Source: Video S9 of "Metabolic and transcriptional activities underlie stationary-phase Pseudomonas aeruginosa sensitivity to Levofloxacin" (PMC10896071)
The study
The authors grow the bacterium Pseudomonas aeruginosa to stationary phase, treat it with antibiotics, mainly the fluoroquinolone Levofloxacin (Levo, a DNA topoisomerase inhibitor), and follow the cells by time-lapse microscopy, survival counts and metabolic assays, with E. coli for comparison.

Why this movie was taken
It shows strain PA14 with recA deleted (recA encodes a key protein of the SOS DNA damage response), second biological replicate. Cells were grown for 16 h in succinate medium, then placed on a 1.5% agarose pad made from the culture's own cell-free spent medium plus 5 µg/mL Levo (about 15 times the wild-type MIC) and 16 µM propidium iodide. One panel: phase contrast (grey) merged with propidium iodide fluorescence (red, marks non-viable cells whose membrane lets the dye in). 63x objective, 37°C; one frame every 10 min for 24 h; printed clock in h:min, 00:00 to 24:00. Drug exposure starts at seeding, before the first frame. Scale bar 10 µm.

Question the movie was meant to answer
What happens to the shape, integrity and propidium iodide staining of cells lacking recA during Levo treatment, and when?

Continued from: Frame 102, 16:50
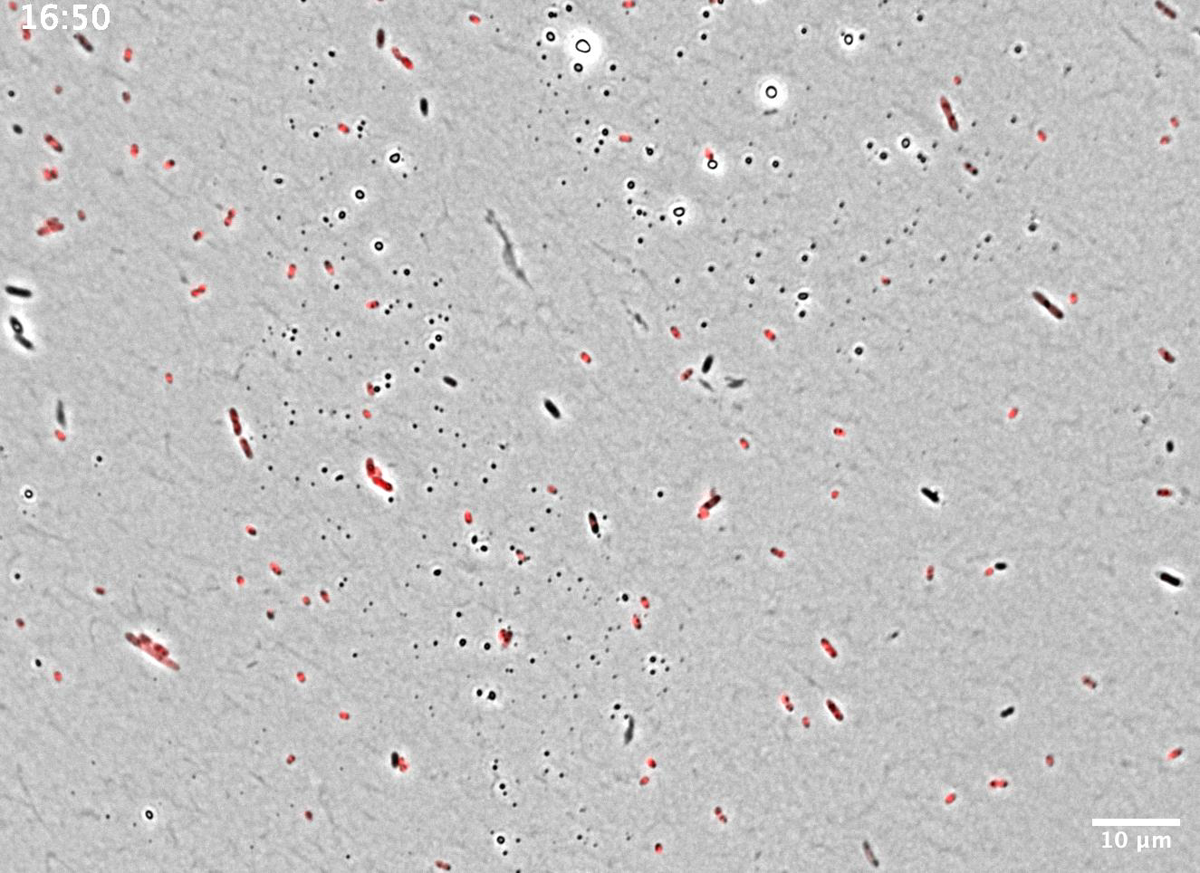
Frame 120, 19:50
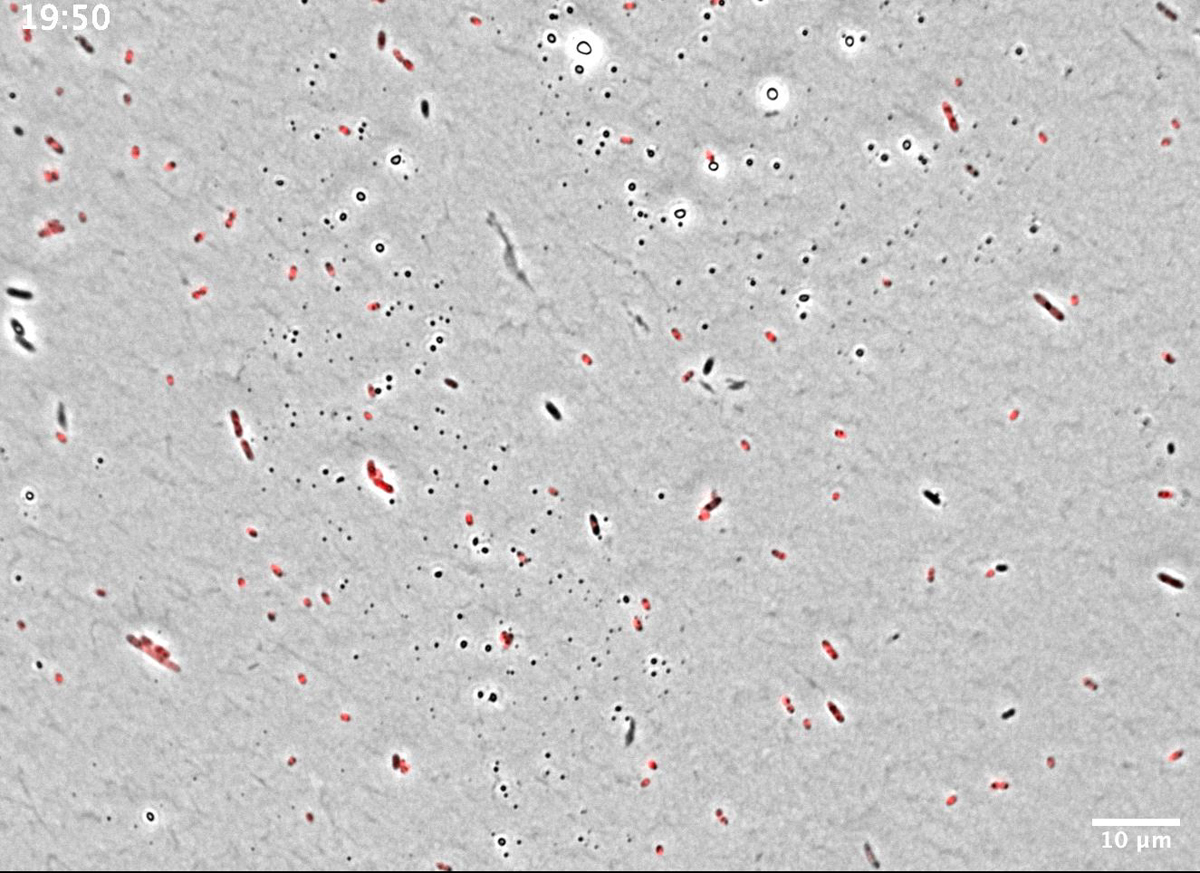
Cell death continues at a low rate, and growth has essentially stopped among the remaining dye-free rods. An elongated rod that has been permeable since about 10:00 now relaxes: around 17:50 it shortens from roughly 4.3 to 3.7 µm and its propidium iodide signal stands out more. This again fits a leak followed much later by loss of turgor. The neighbouring 4.5 µm rod, stained since about 14:00, keeps its length, so the delay between these steps differs even among similarly long cells.

The dense rod at the right edge takes its next step. Its condensed body, about 2.7 µm, refills the outline to 3.3 µm between 17:10 and 17:20, and its faint dye signal then rises steadily to 19:50. The refill before clear staining repeats what earlier rods did and probably marks failure of the inner membrane.

Two shorter cells become tinted by 19:50: one compact rod left of centre and one beside an already dead neighbour near the bottom. None visibly bursts.

About ten rods remain dense and dye-free without measurable lengthening. Several of them had lengthened in the first five hours, so their persistence cannot be put down simply to inactivity. They may have fewer lethal topoisomerase lesions, or carry breaks that propidium iodide cannot reveal.

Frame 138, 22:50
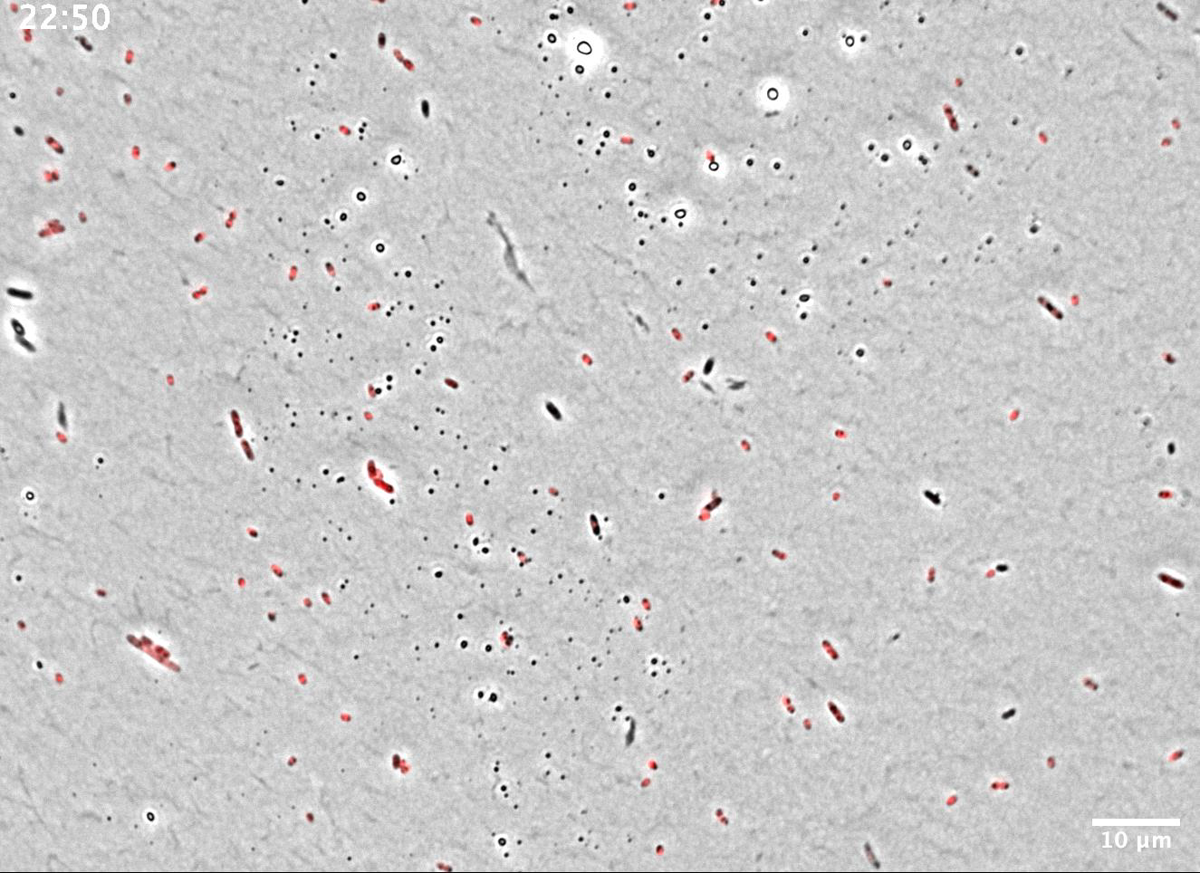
The last deaths follow the same course, first leak and then collapse, while no dye-free rod measurably grows. The long rod that began to stain at about 14:00 yet stayed near 4.5 µm now shortens to 3.7 µm between about 22:10 and 22:30, and becomes paler and patchier. Its envelope therefore probably kept the wall stretched for about eight hours after admitting propidium iodide, then let it relax without bursting.

The dense rod at the right edge, faintly stained at 19:50, is now clearly stained along its length while keeping its size and density, so it has not reached collapse. A compact rod left of centre also brightens gradually, without swelling or shrinking, which points to slow permeabilisation rather than sudden rupture.

About ten rods stay dense and dye-free. They are not all inert cells: one had grown from 1.7 to 3.2 µm and another had become an angled pair before stopping. Some hold their length, while others have slowly shortened, one from about 3.1 to 2.5 µm, so they may differ in how far condensation has gone. Without regrowth after drug removal none can be called survivors.

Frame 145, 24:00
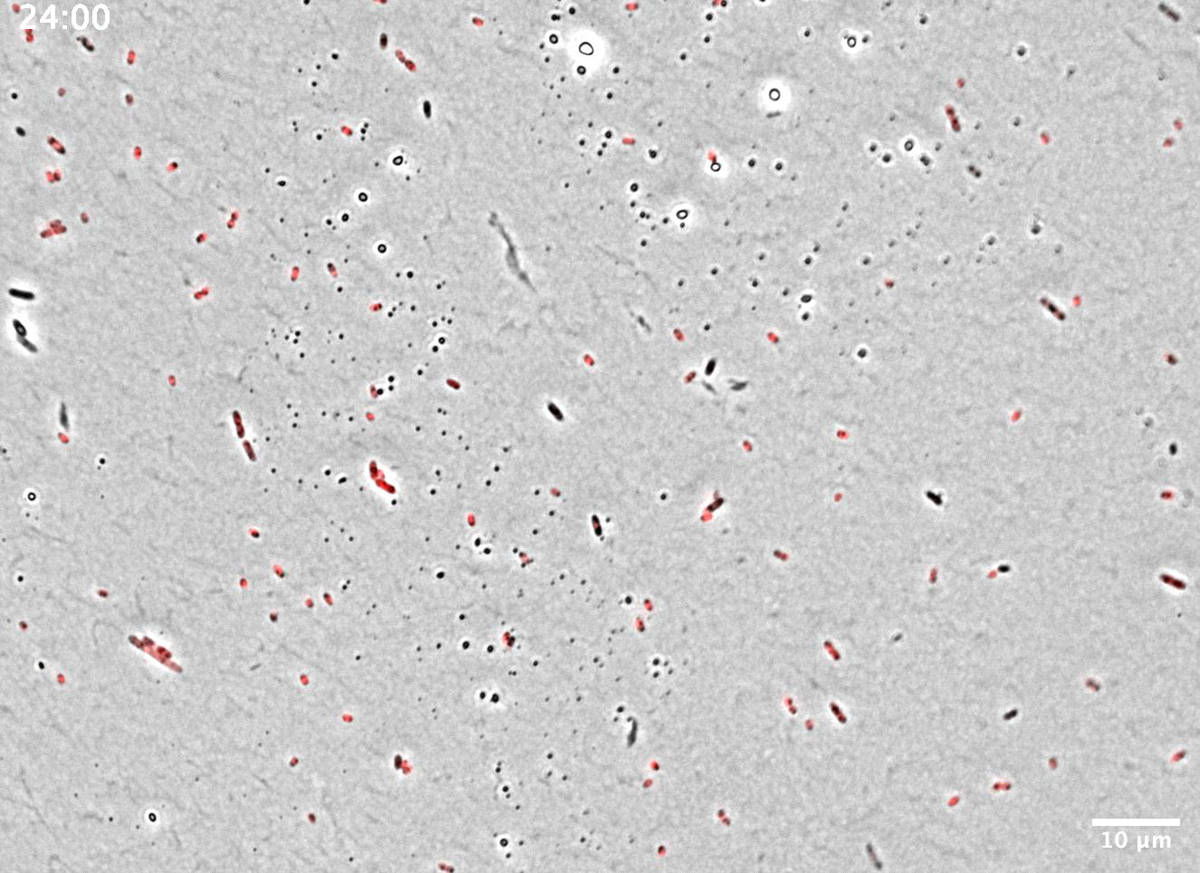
The population has reached a near-standstill: over this last 70 minutes no cell clearly grows, divides or collapses. Permeabilisation is still creeping on, however. The compact rod left of centre goes on brightening, and two of the rods that had excluded propidium iodide throughout show a barely measurable tint by 24:00. The dense rod at the right edge stays stained at about 3.2 µm, so it has not moved from leak to collapse. The long rod that shortened at about 22:20 remains near 3.7 µm, which suggests its wall relaxation is complete and the sacculus is stable. The stained cells keep recognisable outlines, consistent with the absence of RecA-dependent lysis, although this movie has no RecA-positive comparison.

Across the 24 hours, loss of RecA prevented neither early elongation nor some division. Most of the longest cells then became permeable, mainly between about 6 and 15 hours, while many compact rods had already failed in the first hour. About ten dense rods still exclude the dye or nearly so, and at least half of these had lengthened early on, so inactivity alone does not explain them. In later work on stationary-phase P. aeruginosa, RecA was not needed to persist through Levofloxacin, and persisters mostly avoided double-strand breaks rather than repairing them (PMC12838390). Some of these rods could be such cells, which only drug removal could test.

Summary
Levofloxacin traps topoisomerases on cut DNA, and cells without RecA should lack recombinational repair, SOS induction and RecA-dependent pyocin lysis. At 00:00 the population is compact stationary-phase rods, some 35–40% already propidium iodide-positive. Nearly half of the rest stain in the first hour without growing. Many survivors elongate on spent medium, mostly by about 04:50, and several divide; the longest rod reaches about 10 µm by 06:20 without visibly dividing. Grown cells begin to leak at about 05:50, and most of the longest fail between about 6 and 15 hours. Several first show their dense cytoplasm withdrawing from a pole, then suddenly refilling the outline as it pales; dye follows, and finally the rod shortens, sometimes hours later. None visibly bursts. By 24:00 the field is nearly static, with about ten dense rods that exclude dye or nearly so. At least half of these had grown early, so neither growth nor inactivity alone predicts fate, and DNA damage is not shown.

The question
The movie answers this clearly for shape and timing, and partly for integrity and cause. Cells lacking RecA keep rod outlines: many lengthen, some to 3–5 µm and a few further (04:50). Staining is present at 00:00, jumps in compact cells within the first hour (01:50), reaches elongated cells mainly at about 6–15 hours (07:50, 10:50, 16:50), then continues sporadically (19:50, 24:00). Collapse, when it comes, is paling and shrinkage rather than visible bursting. In the study's wild-type PA14 companion movie, by contrast, at least three dense rods or pairs turn into pale, dye-fringed debris within single ten-minute intervals before 03:00. This fits earlier work in which ciprofloxacin-induced explosive lysis in biofilms was lost without recA (PMC4834629). The contrast is not absolute: in the other PA14 recA replicate one cell abruptly falls to a pale, fragmented remnant at about 05:00. Without untreated cells, death cannot be assigned to Levofloxacin, and dye exclusion does not prove viability.

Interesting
First, cytoplasm condenses before dye enters. One rod's dense body shrinks from 4.7 to 3.2 µm between about 8 and 12.5 hours, then refills 4.6 µm within ten minutes, which could be mistaken for growth; others do the same at about 09:30, 14:30 and 17:20. Fluoroquinolones condense E. coli cytoplasm through membrane damage (PMC8055701). The sequence is well supported, its cause here is not. Test with inner-membrane, periplasmic and cytoplasmic labels, membrane-potential dye and osmotic support.

Second, a rod that stains abruptly at 09:10 loses most of its dye by 17:00 while staying phase-dark, far more than long-dead cells fade. DNA degradation could explain it, as RecBCD degrades broken DNA in E. coli recA mutants. The loss is fairly sure, the mechanism speculative. A curved rod and a top-right rod also fade, but only after turning pale, so loss of contents may suffice there. Test with a DNA label and a recA recB mutant.

Third, a roughly 10 µm rod forms without RecA, suggesting SOS-independent division arrest, perhaps nucleoid occlusion. Confidence is moderate, since a hidden septum is possible and it is one cell. Test with membrane, FtsZ and nucleoid labels.

